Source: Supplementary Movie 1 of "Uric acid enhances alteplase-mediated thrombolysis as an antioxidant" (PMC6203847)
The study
The authors perfuse blood from healthy human volunteers through a microchip capillary coated with collagen and tissue thromboplastin, which promotes thrombosis (T-TAS flow-chamber assay). They test what uric acid (UA), alteplase (recombinant tissue plasminogen activator) or both do to thrombus formation and lysis under flow.

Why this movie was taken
It compares two treatments of (by context) whole blood, side by side: left panel alteplase alone, right panel UA plus alteplase. Final concentrations are alteplase 500 IU/ml and UA 10 mg/dL; UA is added 10 min before alteplase, and perfusion starts right after alteplase. Flow is 4 µl/min (initial wall shear rate 240 per second). Imaging is by the built-in light microscope, with no fluorescent marker; the paper describes thrombi as white. The assay is analysed over 30 min, but the movie's time span, frame interval, scale and flow direction are not given. The left panel is black in the last frame; the paper does not say why.

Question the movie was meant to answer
How do thrombi in the perfused capillary behave over time with alteplase alone and with UA plus alteplase?

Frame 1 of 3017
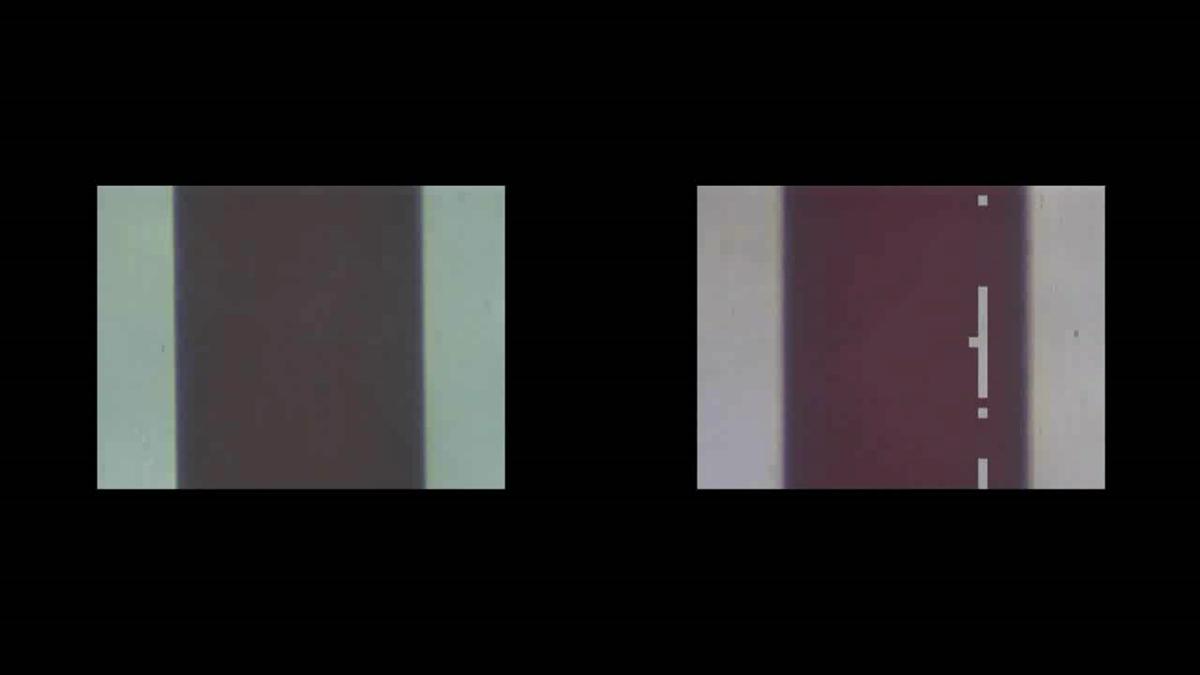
Whole human blood fills two capillaries whose walls imitate an injured vessel, and neither yet holds a visible thrombus. Red cells, packed with light-absorbing haemoglobin, make each lumen a uniformly dark band between clear chip walls; platelets and fibrin carry no pigment, so a growing thrombus should displace red cells and appear as a pale patch. No such patch interrupts the blood in either panel, and the straight, blocky pale marks on the UA plus alteplase side are image artefacts, not clot.

In this kind of assay, von Willebrand factor bound to collagen captures platelets, which activate and recruit others, while tissue thromboplastin triggers the extrinsic pathway, generating thrombin that further activates platelets and converts fibrinogen to fibrin. Alteplase opposes this by converting plasminogen, most efficiently on fibrin, to plasmin, which cuts the mesh. Flow both delivers platelets and pulls on weakened clot, so what remains at any moment reflects deposition against lysis and detachment.

The experiment asks whether uric acid, an antioxidant at a high but physiologically attainable concentration, shifts that balance when added before alteplase. The difference in tint between panels probably reflects illumination, so it should not be read as a treatment effect. This frame serves as the thrombus-free baseline.

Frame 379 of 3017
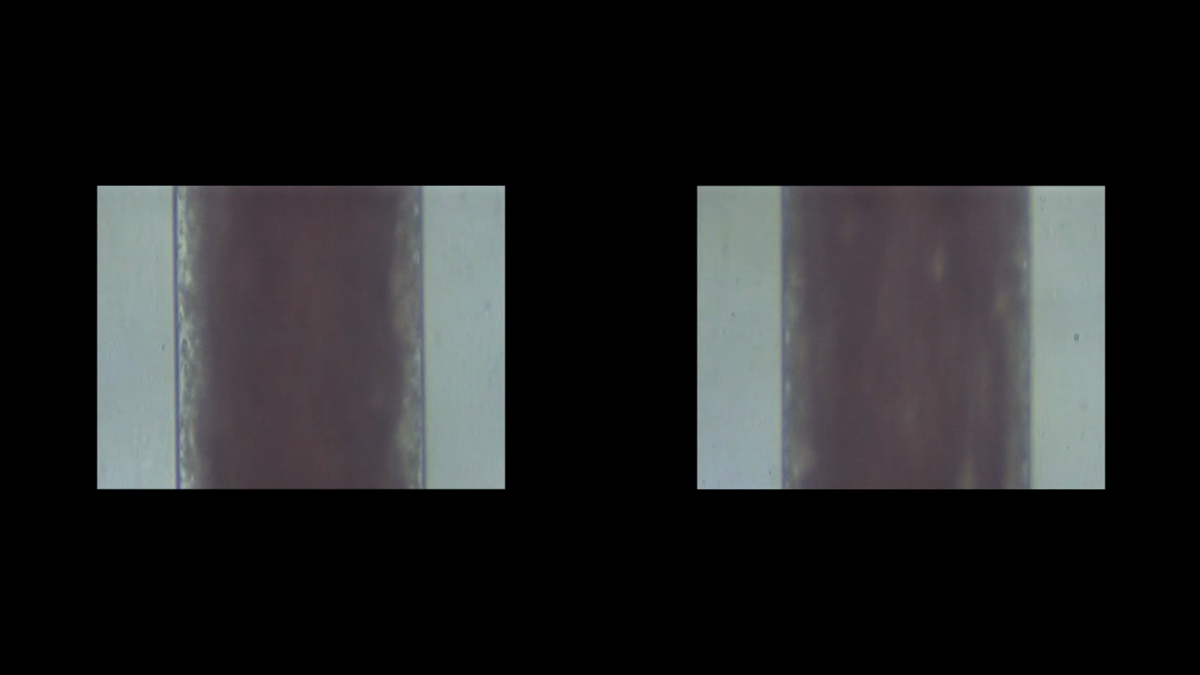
Thrombi are now building in both capillaries, so deposition is outpacing lysis despite alteplase. After a quiet stretch of roughly 140 frames, pale clot appears on the walls of both at about the same time. With alteplase alone it grows into a granular layer along both side walls that thickens inward and becomes nearly continuous, narrowing the blood column. With UA plus alteplase, the wall deposits stall and stay thinner and patchier, but the mid-lumen pales almost as early as the walls do, with faint streaks aligned with the channel. One bright spot there holds its place, so it is probably a small aggregate anchored to the floor or ceiling rather than a passing clump.

The lag probably reflects the time platelets and thrombin need to reach self-amplifying activation. Slow flow beside the walls would retain thrombin and favour fibrin there. Alteplase may lag further, since it works best once fibrin exists, and platelet-rich clot generally resists lysis. Because clot with UA begins no later and also coats the mid-lumen, the sparser wall layer may mean a different distribution of deposition, or faster lysis at the walls, rather than less clot overall; a single pair of runs cannot separate these from run-to-run variation.

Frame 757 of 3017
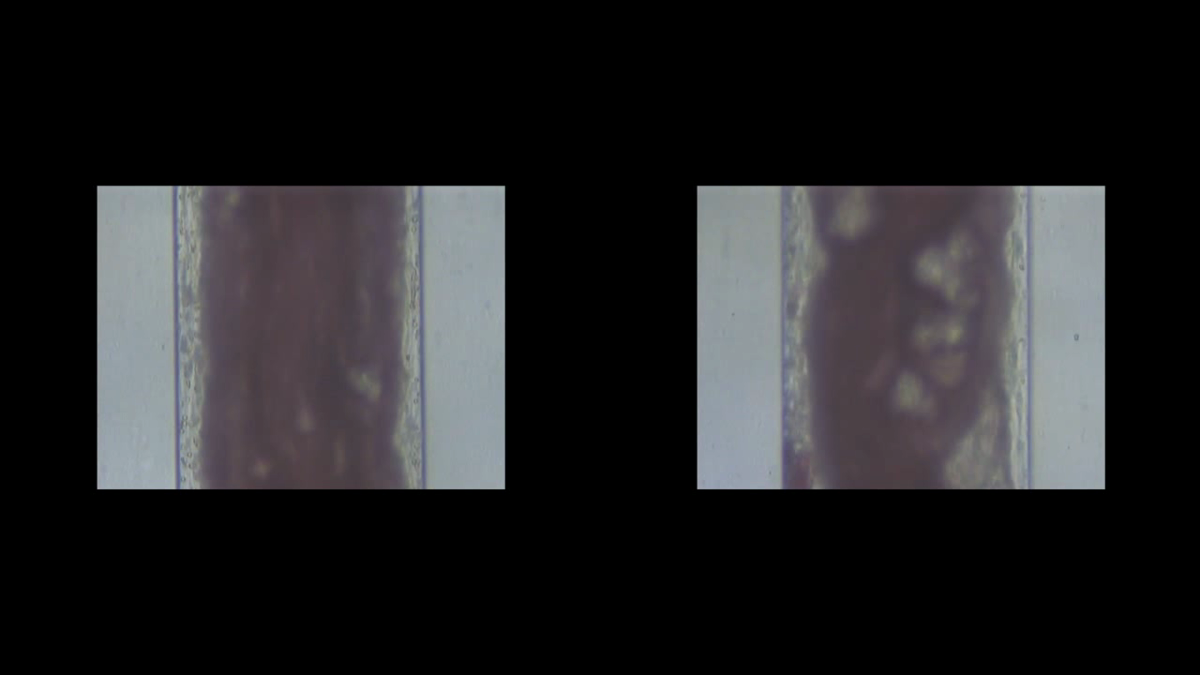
Deposition now outruns lysis more strongly with UA plus alteplase, reversing the earlier ranking. Its wall clot, which began as early as the other but then stalled, resumes growth until one layer matches and the other exceeds most of the alteplase-alone wall clot, so the thin early layers were a pause rather than lasting suppression. Its mid-lumen aggregates enlarge in place from small seeds, confirming the anchoring suggested earlier, and some begin to join into clusters. One near the side wall spreads into a broad wedge that merges with the thickening wall layer. Growth at fixed sites fits activated platelets recruiting others through ADP and thromboxane, with thrombin adding fibrin; platelet-rich cores would resist plasmin.

With alteplase alone, the wall layers become more sharply defined but thicken little, and only a few small aggregates appear mid-lumen, suggesting deposition and loss are closer to balance there.

Late in the interval, a small red-cell-filled patch opens within the UA-side wall clot. Blood has re-entered there, possibly through local lysis or tearing, since pumped flow through a narrowed lumen raises shear.

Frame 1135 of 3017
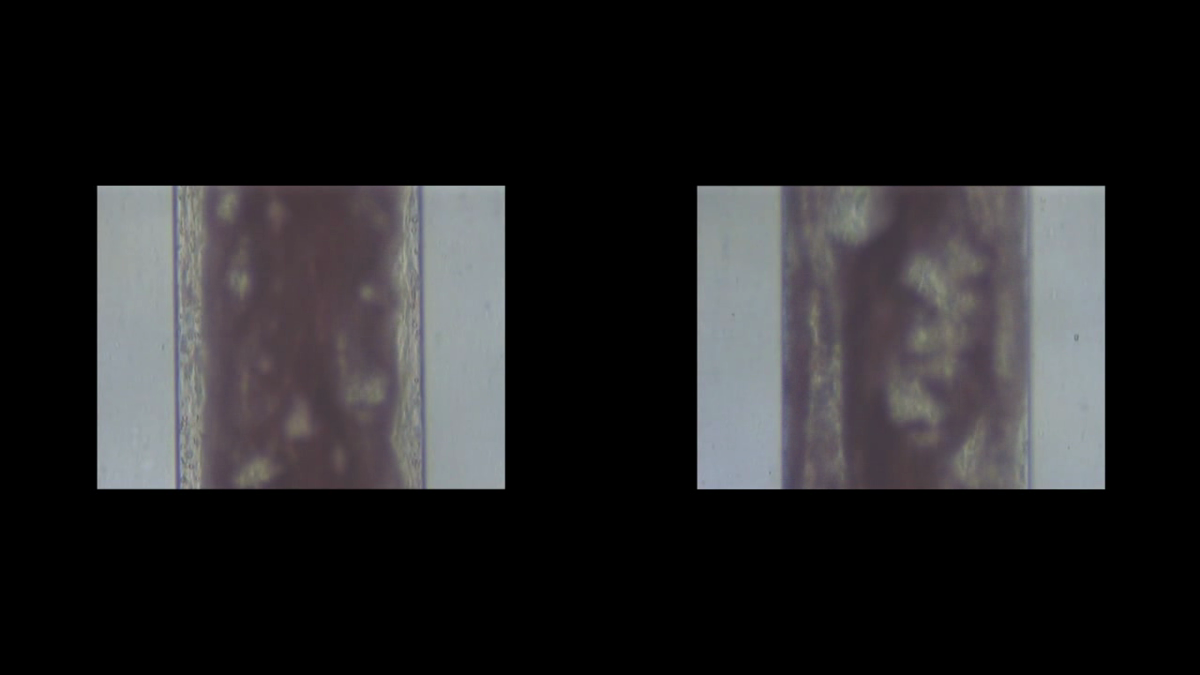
With UA plus alteplase, the wall thrombus abruptly loses its hold on the coated surface. After staying attached for about half the interval, the layer on one side lifts off along its whole visible length within about 12 frames and stands inward as a cohesive strip with a red-cell-filled gap behind it. Shortly afterwards the opposite layer springs inward within at most six frames, letting blood in behind it; it swings partly back and pales again, but a pocket of blood remains at the broad wedge and the layer then thins. The earlier red-cell patch had refilled with pale clot before this, so it was a brief breach, not steady erosion.

Both layers come away as intact sheets, so adhesion failed before the clot dissolved. Plasmin may have cut fibrin near the wall, and the pressure of pumped blood in a narrowed lumen then peeled the clot away; mechanical failure alone could do the same. The mid-lumen aggregates stay anchored, enlarge and fuse, as expected if they are richer in platelets and so resist lysis.

With alteplase alone, the wall layers stay attached while mid-lumen aggregates multiply and grow, so deposition there now exceeds loss rather than balancing it.

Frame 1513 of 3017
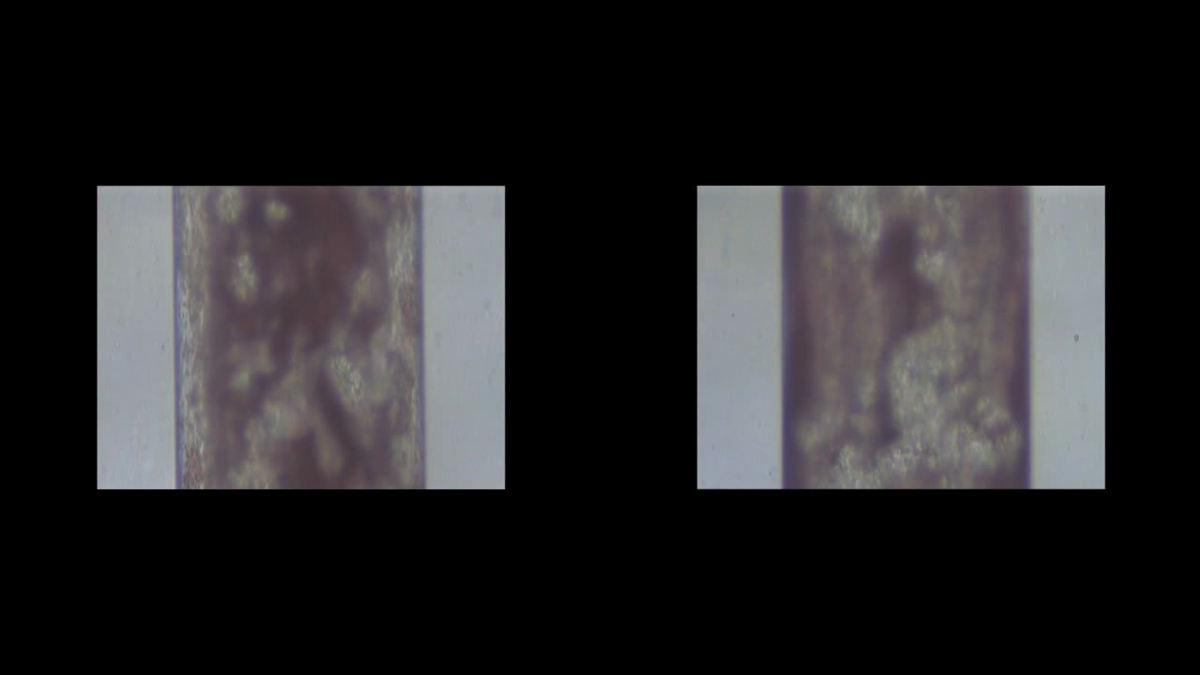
With UA plus alteplase, clot is shifting from the side walls into the lumen, where it now nearly blocks the capillary. The peeled strip blurs into faint streaks; a thin pale layer briefly re-forms at that wall and then goes, leaving red-cell-filled lanes along both walls. Meanwhile the fused aggregate compacts into a rounded mass, perhaps through platelet contraction, and joins a second mass that advances into view from one end of the channel and spreads across most of the width. Blood probably now escapes through the wall lanes, where concentrated shear could keep stripping or preventing new clot. The hazy, paler lumen elsewhere suggests thin or out-of-focus clot displacing red cells.

With alteplase alone, mid-lumen aggregates enlarge and bridge to one wall, leaving narrow blood channels. Only late do red cells enter the wall layers, and they seep into small patches rather than lifting a whole sheet. Both capillaries therefore share the shift of clot into the lumen, with alteplase alone later, but so far not the sudden peeling. Narrowing of the lumen may drive the shift in both, with plasmin weakening the fibrin; one pair cannot show whether UA explains the peeling.

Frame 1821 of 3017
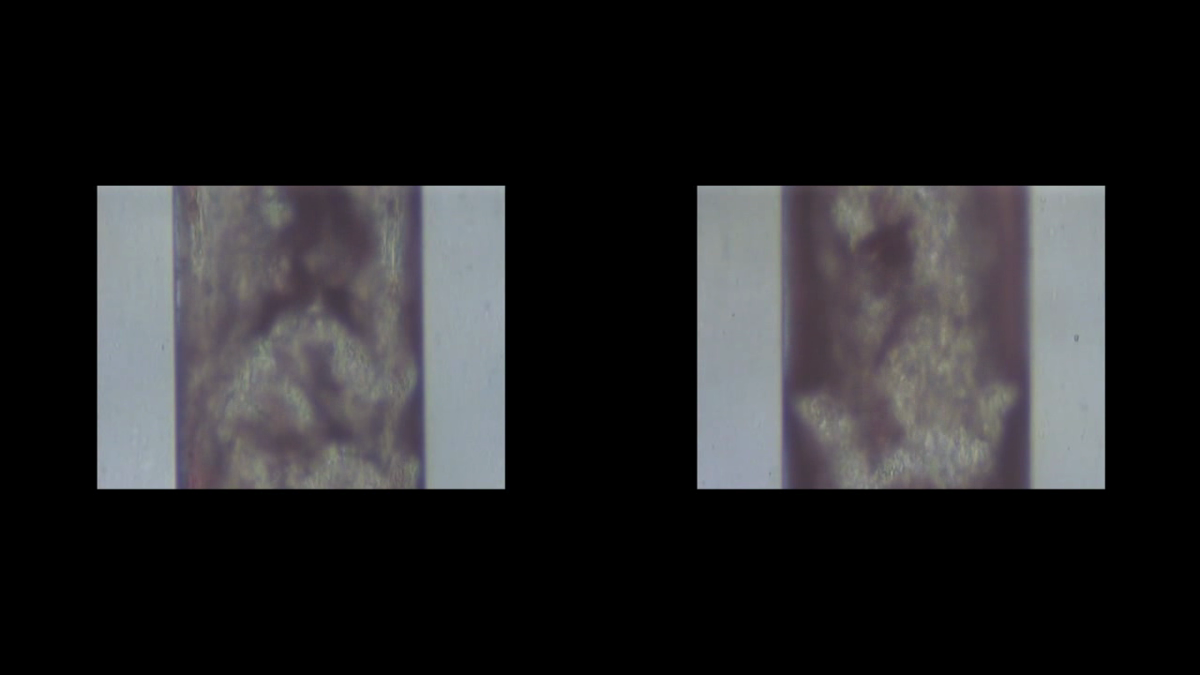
With alteplase alone, the thrombus now partly follows the course seen earlier with UA: clot leaves the side walls while the lumen fills. Separate mid-lumen aggregates link into an arch across most of the width, first as a thin bridge that then thickens, cutting the central blood column into shrinking red-cell-filled pockets. Pale clot covers a growing share of the lumen, from roughly 45% to 55%. Meanwhile, the granular layer on one wall loses definition, and a red-cell lane opens along the other. This loss is gradual, over some 300 frames, unlike the sudden peeling with UA. As blocked central flow diverts there, rising shear would strip clot already weakened by plasmin.

With UA plus alteplase, the balance tips the other way: pale cover falls from roughly 70% to 50% of the lumen. The wall lanes become wider and clearer as the faint streaks and haze fade, while the brightest central clot holds its area and consolidates into a connected mass with arms reaching toward both walls. The loss is therefore of thin clot, perhaps dissolved by plasmin, perhaps stripped by flow or compacted into the centre. The capillaries differ in direction over this interval, but the UA side had filled first, so this pair still cannot show that UA enhances lysis.

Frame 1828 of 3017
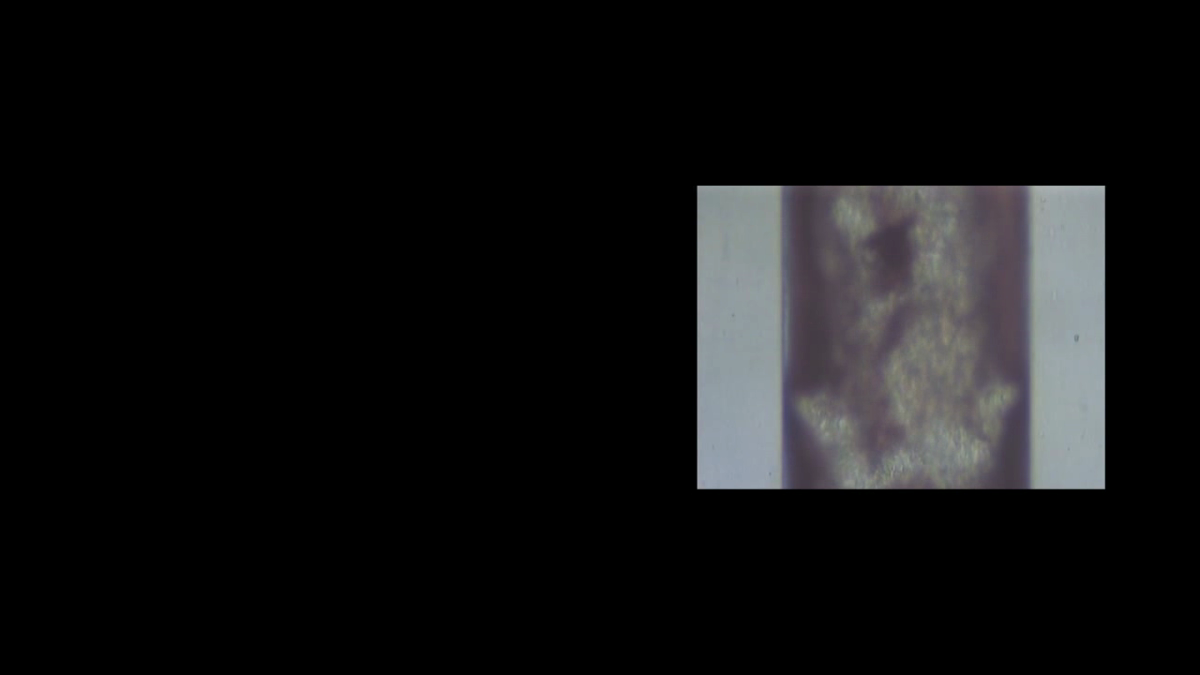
The alteplase-alone record stops here: its panel goes black within a few frames and stays black, far too abruptly for lysis or clot growth, so it says nothing about that thrombus's later fate. Our last view is a capillary mostly filled by the mid-lumen arch, with clot still present and some blood-filled channels beside it. In T-TAS generally, complete occlusion is scored when clot raises the upstream pressure by 80 kPa, and analysis covers 30 min (PMC3908954). That capillary may therefore have occluded first, but a shorter clip or an editing choice would look the same, and no pressure trace is shown.

With UA plus alteplase, the central mass and its arms hold their places and both wall lanes stay filled with red cells. Only the blood pocket within the clot shifts slightly in outline, too little over seven frames to call lysis. From here on the movie offers no simultaneous comparison, so continued patency in this capillary alone could not be credited to UA.

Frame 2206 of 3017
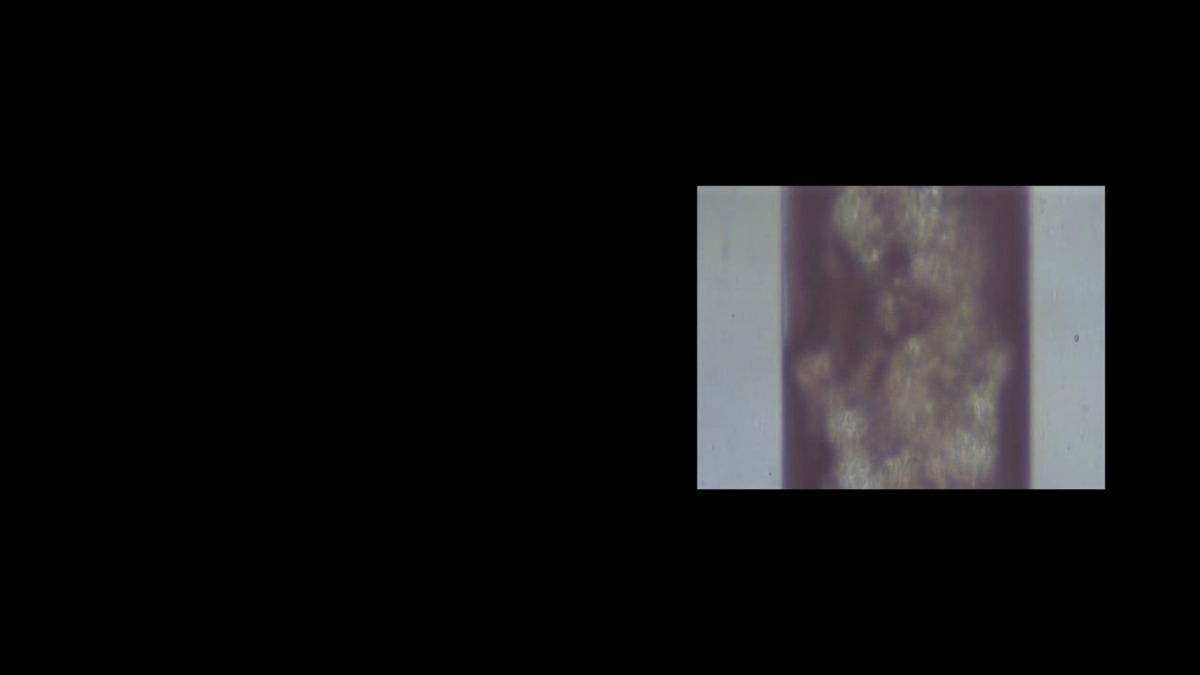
With UA plus alteplase, the thrombus is remodelling rather than clearing: clot opens in some places and builds in others, while the bulk stays anchored. The original blood pocket shrinks as a second, rounder one opens in the clot beside it, then partly refills with pale material, so these breaches remain transient. Clot beside one wall thins more lastingly, letting red cells widen that lane into the lumen. Plasmin may be weakening fibrin there until flow tears it open, with fresh platelets sealing some gaps, but shear alone could do this.

Both wall-reaching arms advance their tips along the channel in the same direction while the rounded central mass largely holds position, which suggests growth at an exposed face more than wholesale sliding. The base of one arm also draws inward, leaving more blood behind it. The central clot looks redder and less distinct, probably because red cells pass over or into it. None of this isolates a UA effect.

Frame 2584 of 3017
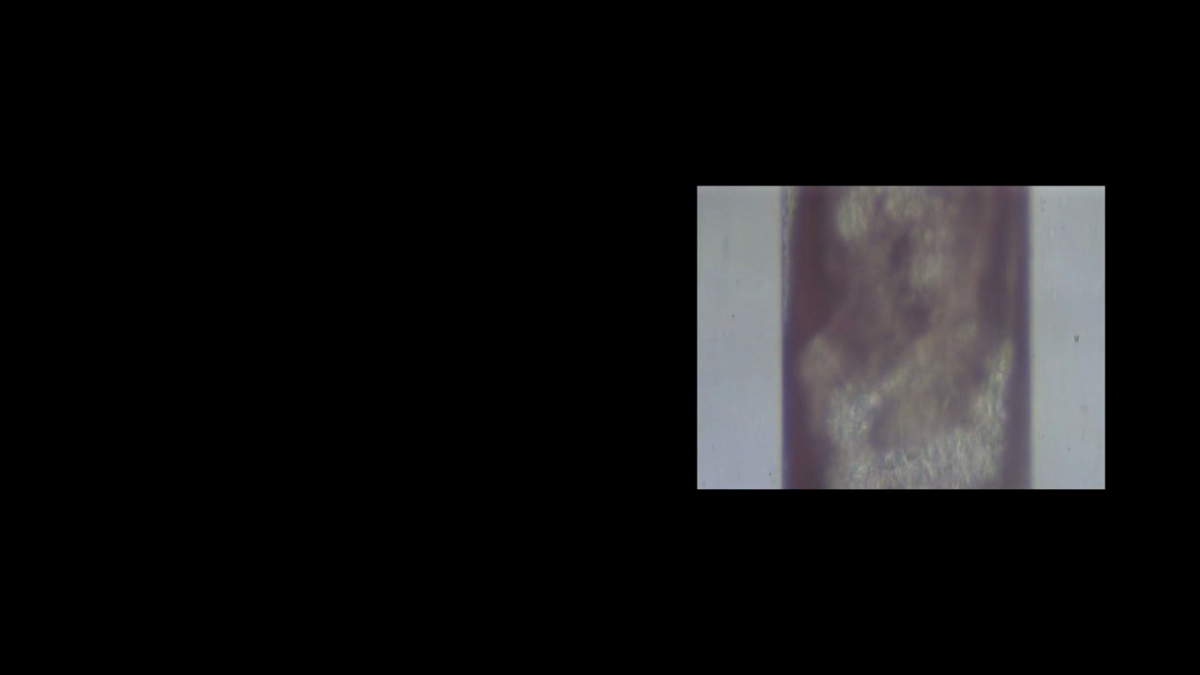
With UA plus alteplase, clot is now consolidating at the base of the wall-reaching arms, and the capillary gains clot overall, with pale cover rising from roughly half to over 60% of the lumen. Two blood pockets open wide early on, but they are transient again and largely fill with pale haze. The gaps at the base of the arms then fill in, and a dense, finely striated band joins the arms across most of the lumen. The arms barely advance, so growth has shifted from their tips to this base, probably through new platelets and fibrin, though compaction or drifting clot could contribute.

The clot at the other end keeps about the same amount of dense pale material. The tissue between stays reddish and becomes hazier, as if thin clot mixes with red cells passing over or through it. Plasmin may be limiting dense fibrin there, but shear or continual embolisation would look alike.

Both wall lanes persist, probably keeping the vessel patent. Haze spreads toward the widened one and a thin granular deposit re-forms on its wall toward the arm-tip end, so its thinning was less lasting than I suggested and the coating there still captures clot.

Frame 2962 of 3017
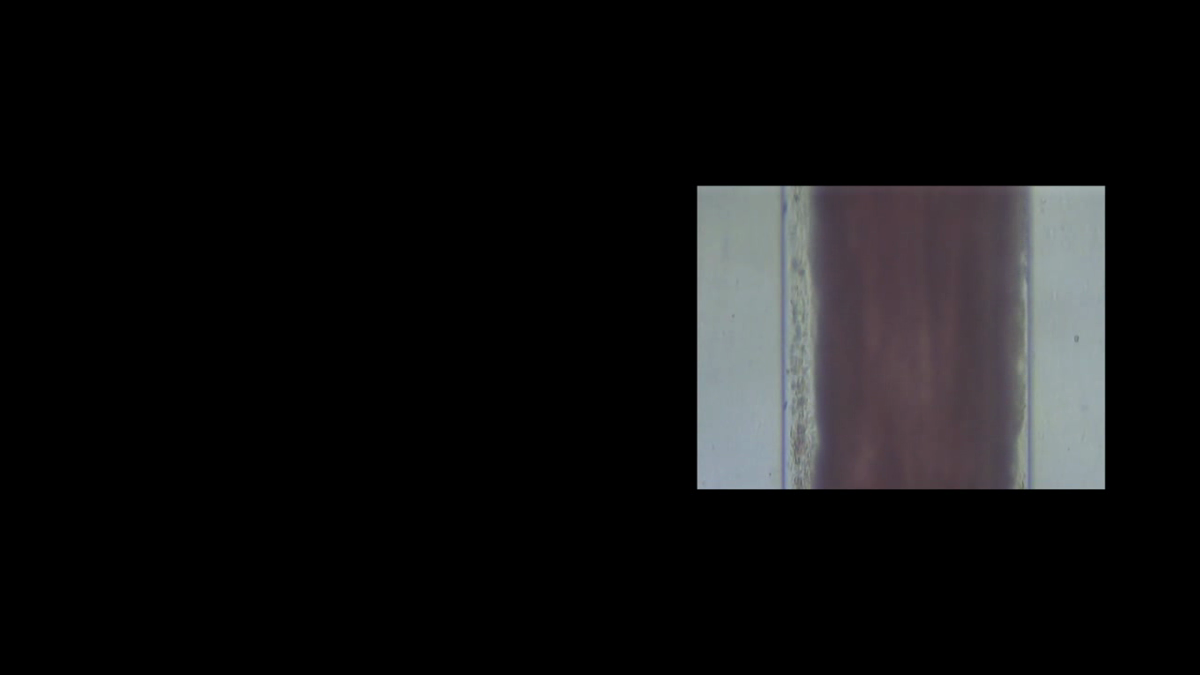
With UA plus alteplase, the central thrombus is swept out whole: this is embolisation caught in passing, not dissolution. Beforehand it was still consolidating. The gap between the wall-reaching arms filled with dense pale clot, thin deposits returned on both walls, and only a thin lane of blood remained along one wall. Then, within six frames, a denser clot spans the full width; in the next sampled view only its ragged rear edge remains, toward the arm-tip end, with dark blood behind it. The lumen is clear at most 18 frames after the old mass was last in place.

The plug was therefore probably longer than the view, and downstream probably lies toward the arm tips, though the frames are too sparse to follow the motion. Pressure behind a near-occlusive plug probably tore it free; plasmin may have weakened its anchorage, but force alone could suffice.

The sweep leaves both walls bare. Granular clot then covers one wall within about 40 frames of clearance, and the other follows more thinly. The first wall clot took about 140 frames even to appear, so if the frame interval is constant the surface is now primed, perhaps by bound thrombin or activated platelets, or alteplase is weaker. With no alteplase-alone view, the loss cannot be credited to UA.

